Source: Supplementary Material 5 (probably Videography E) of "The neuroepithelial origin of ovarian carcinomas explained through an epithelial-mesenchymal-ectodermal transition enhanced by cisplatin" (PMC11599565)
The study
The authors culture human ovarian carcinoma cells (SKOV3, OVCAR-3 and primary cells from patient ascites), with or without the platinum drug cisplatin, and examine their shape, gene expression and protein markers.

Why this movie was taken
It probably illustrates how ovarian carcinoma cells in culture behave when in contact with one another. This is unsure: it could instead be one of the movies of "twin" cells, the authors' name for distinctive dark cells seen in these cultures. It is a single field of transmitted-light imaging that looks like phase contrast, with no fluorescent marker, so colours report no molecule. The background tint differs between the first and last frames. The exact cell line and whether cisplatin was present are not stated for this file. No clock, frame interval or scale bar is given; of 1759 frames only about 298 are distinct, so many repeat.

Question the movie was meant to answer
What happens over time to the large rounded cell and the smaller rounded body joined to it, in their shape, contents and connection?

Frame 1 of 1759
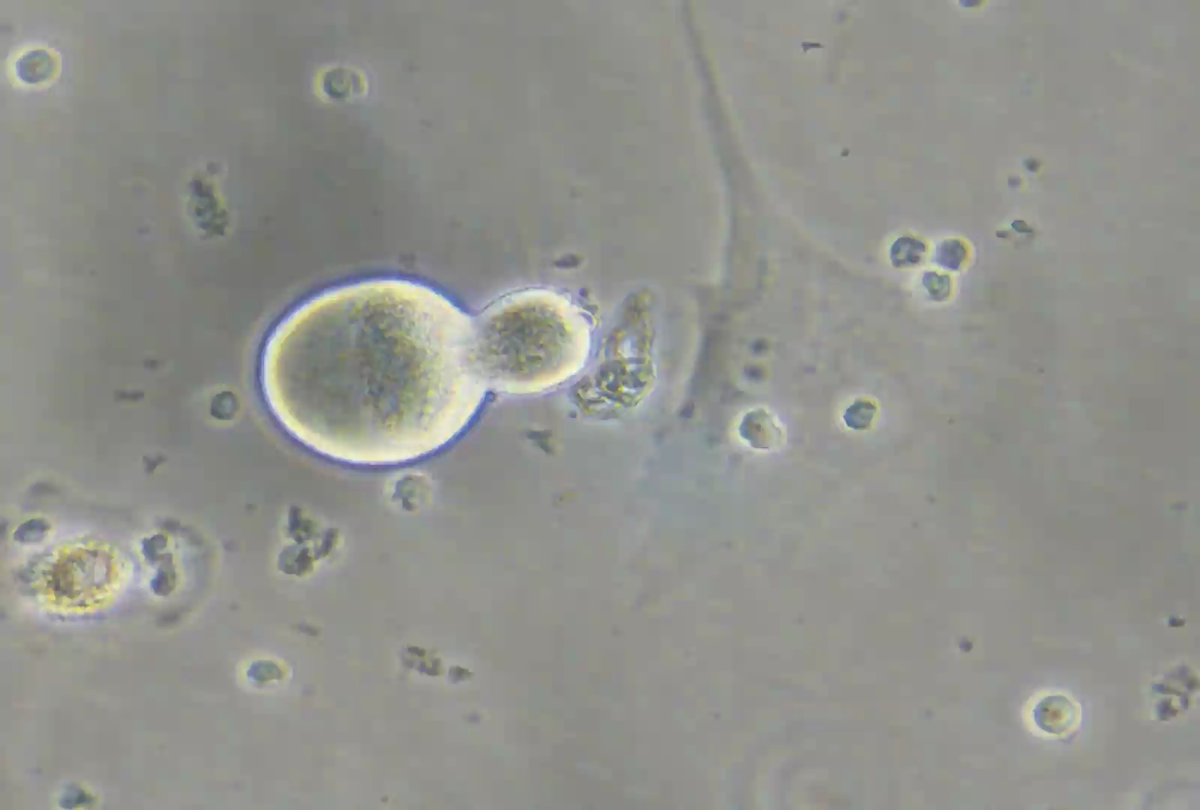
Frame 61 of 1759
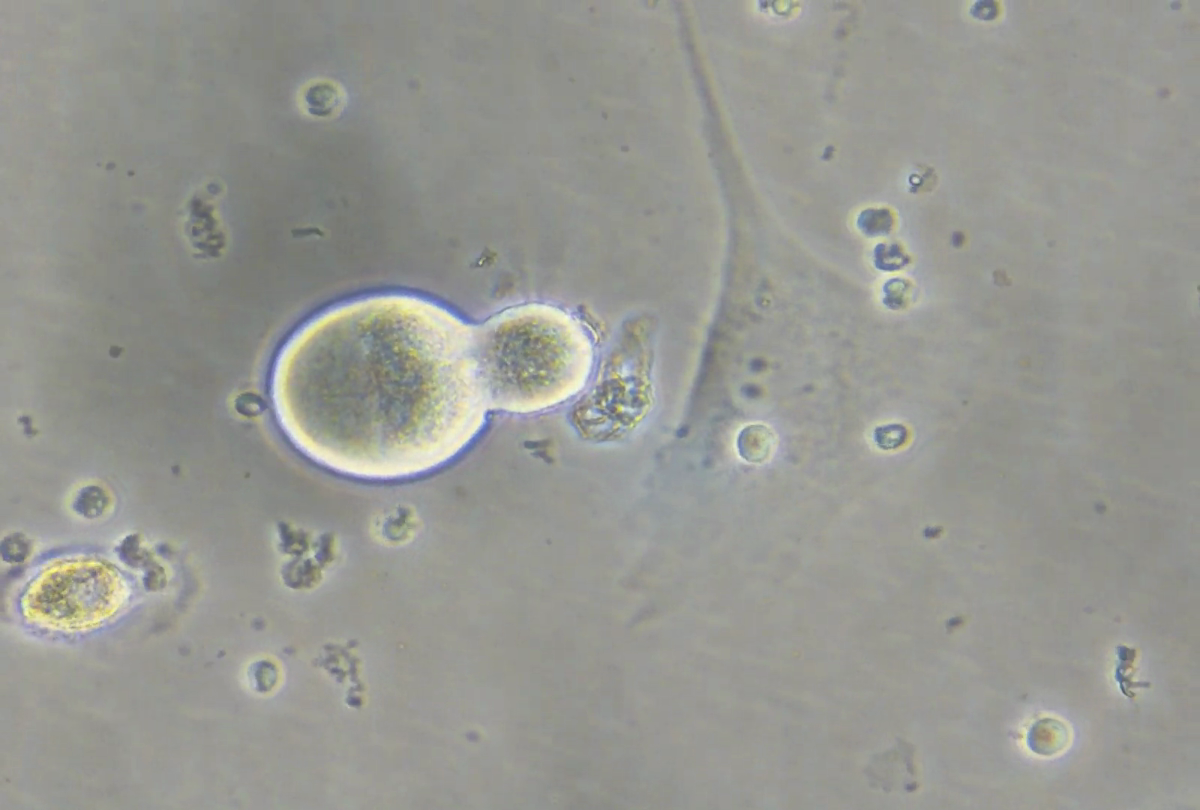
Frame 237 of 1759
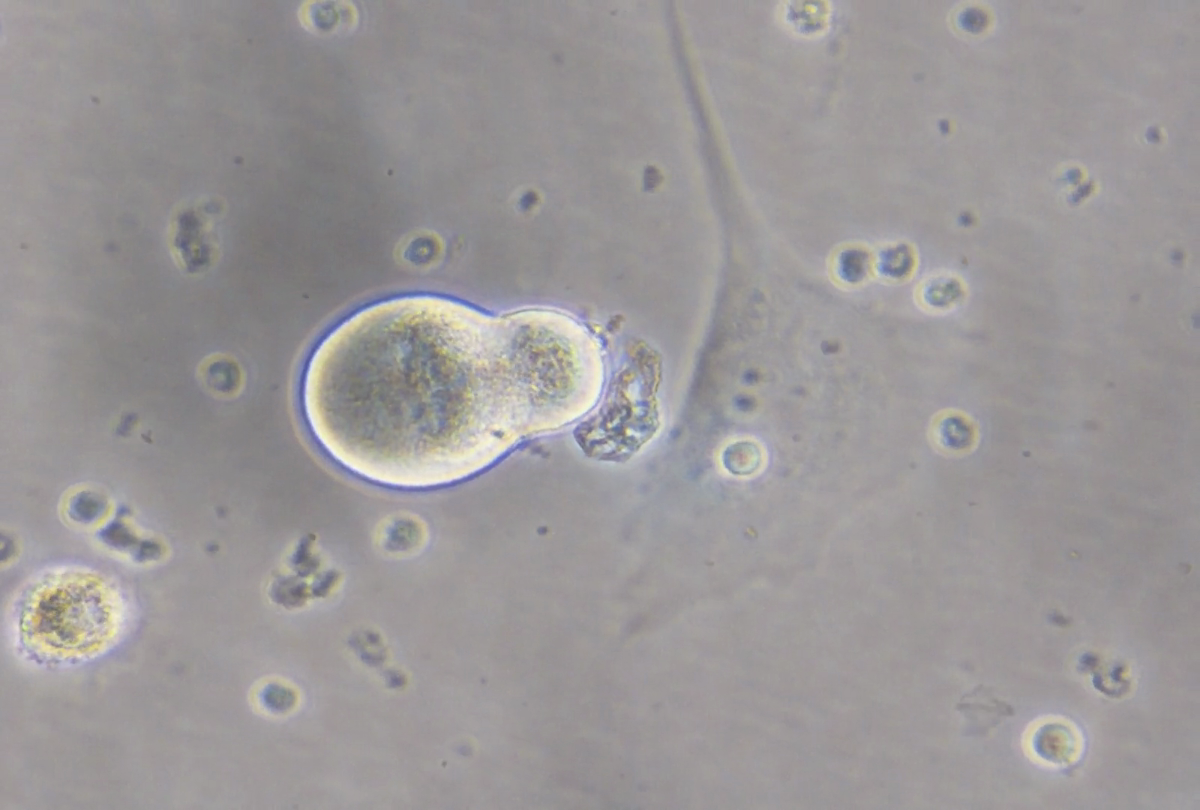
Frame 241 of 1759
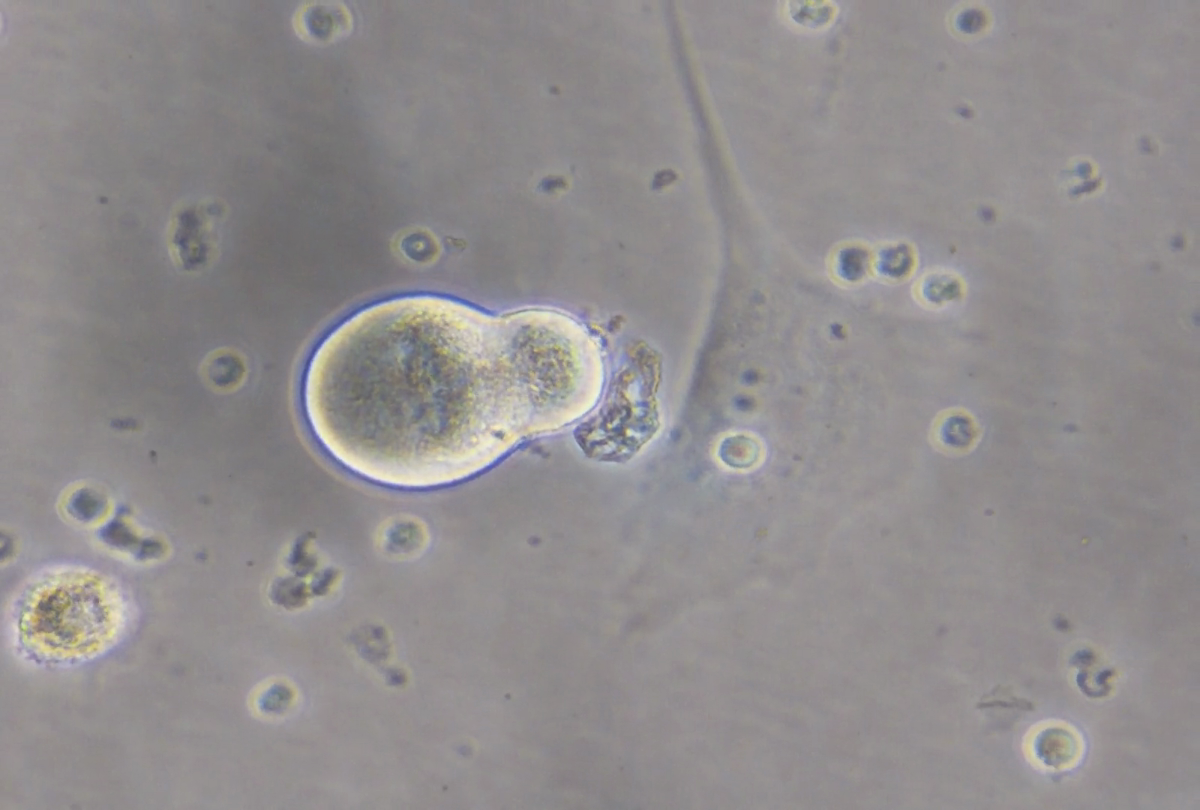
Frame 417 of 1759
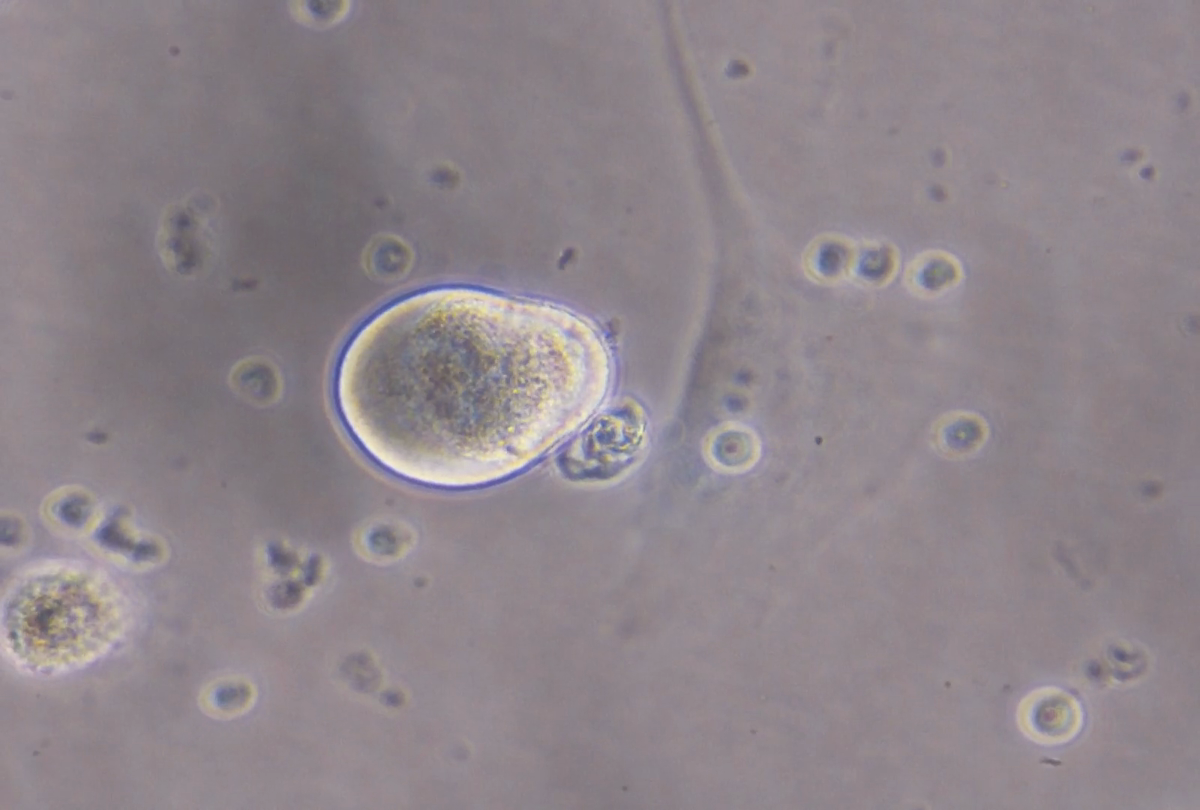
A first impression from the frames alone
The 'inclusion' appears to trace back to a tiny particle in the original cleft, which was overrun or taken in as the neck opened. A small round or dark particle sits just at the notch in the first frames. It lies at the edge around 101, just inside the outline by about 151-251, and near the margin at about 501-645, where the notes' persistent marginal inclusion is found. The link is least certain around 401-451. The notes treat the inclusion as a vacuole but give no origin. If the track holds, the particle was either trapped between the merging surfaces, as in uptake at a closing cleft, or stuck to the substrate while the dome slid over it. The second reading gains support because its field position changes much less than the body's margins do. It would also remove the inclusion as evidence for rotation or for a vacuole holding material. In both cases the particle marks the original junction.

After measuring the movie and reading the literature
Speck at the neck becomes the later inclusion
In one movie of two joined round bodies merging in an ovarian cancer culture, one tiny speck in the crease between them is the same spot later seen as an "inclusion", although the movie cannot show whether it is inside, under or stuck on the body.

Three things could not be tested: the particle's depth, whether it is enclosed, and whether it is attached. There is no z-stack or dye, and no other movie of the paper has a merging pair (0 of 4). The count throughout is one particle in one merger.

The movie shows a large rounded body joined to a smaller one by a neck that widens until one rounded body remains. The first reader proposed that the small inclusion near the final body's lower margin began as a particle in the crease. In the pixels this holds. A forward track stays on one spot to the end with no step above about 5 px, and 12 of 12 backward tracks return to the crease particle. The stretch the reader doubted shows a dark spot in 16 of 16 crops. The crossing is visible: an indentation at frames 61-88, a spot inside the outline by 97-103, a separate pale body by 115-127. Against this, 5 of 60 decoy starts also ended on the spot, so the tracker alone would not settle it.

How it was carried is less certain. Up to about frame 109 it moves with the dish while granules beside it shift right, as if the bright edge sweeps over a stationary speck. From 121 to 601 it moves about 21 px right and 30 px down after field correction, while a floor clump does not. So the reading the first reader leaned towards, a speck stuck to the dish, fits only the beginning. One debris piece on the small lobe makes a similar downward journey, which favours carriage on the body's surface. But their sideways paths differ by more than 20 px, and debris outside the body moved too, so a loose speck pushed from beneath remains a fair rival. Stillness after about 700 decides nothing, because the outline had also nearly stopped.

The particle makes it unnecessary to call the inclusion a newly formed vacuole. It is not a steady marker of the old junction, since after 385 it moves left while nearby granules move right. It does not rule out rotation: surface debris also moved. The late ring may be defocus, but the sharpness measures on floor objects did not confirm this.

The paper cites Videography E, probably this file, as cell-cell fusion and, in the passages read, says nothing of the particle. Figures 2a, 2b and 3a show no such event. Coalescence of ovarian cancer spheroids is published, as is drop-like spheroid fusion. Debris caught in such a neck is a small, ordinary addition, useful as a caution that an "inclusion" in a merged body may be outside material.

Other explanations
(1) Fixed to the dish while the dome slides over it, throughout (about 0.1): fits frames 1-109, when particle (-1,+31) moves like floor objects (-9,+29; -5,+26) while granules move 11-19 px right. Against: at 121-601 it moves (21,30) after correction while the floor clump moves (-13,-6). Its stillness after 700 does not discriminate. (2) Loose on the dish and pushed or dragged from beneath (about 0.25): not excluded; Y-shaped debris outside the body also moved, to (15,26) at 601. (3) Taken into a closed cleft or vacuole (about 0.2; a form of the pocket reading above, so overlapping): fits the crossing and retention to the end; no test of enclosure exists, and it does not move with neighbouring granules. (4) Two objects, a new vacuole replacing the particle (about 0.05): against it, 12 of 12 backward tracks and no gap in 16 of 16 crops at 391-481; in its favour only the 5 of 60 decoy captures. (5) Ring is a real membrane: not needed, as it appears while contrast is lost, but not excluded. Particle contrast correlates 0.87 with core texture and 0.08 with the spread cell, which does not support a whole-field focus change and is confounded by core compaction.

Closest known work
Nearest opened: PMC8358442 (passages): ovarian cancer spheroids coalesce when young ("moruloid") and seldom once coated in matrix. Same: rounded ovarian cancer bodies merging. Differs: no foreign particle followed through the neck in the passages found. PMC7387529 (opened, passages): spheroid fusion measured as viscous-drop coalescence by neck radius; same widening neck; non-tumour spheroids, no cleft particle in the passages found. PMC9957731 (title and abstract only): time-lapse of giant cancer cells in high-grade serous carcinoma. PMC10091871 (title and abstract only): lysophosphatidic acid signalling and entosis in ovarian cancer cells; whole cells, not debris. The search for particles trapped between fusing cells returned nothing relevant. What is left as new: one traced particle in one merger, a detail rather than a new phenomenon.

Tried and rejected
"Stuck to the dish throughout" was tested against a floor clump and disfavoured for 121-601. Two-objects was tested by backward tracking and disfavoured. Focus as a depth gauge was tried and failed: the floor sharpness measures did not fall with the particle's contrast. Whole-body segmentation was coarse, merged attached debris and failed in one late frame, so only the left-margin trend and the bottom margin's small movement are used. The spread cell was dropped as a dish reference because it moves itself. Debris tracking after about 700 is not used. Large frame differences at 61, 241, 421, 1501, 1561, 1621, 1681 and 1741 fall at multiples of 60 frames, consistent with compression keyframes (inference). The field-shift estimator recovered a synthetic shift but falls short of the floor clump's early movement by about 7 px.

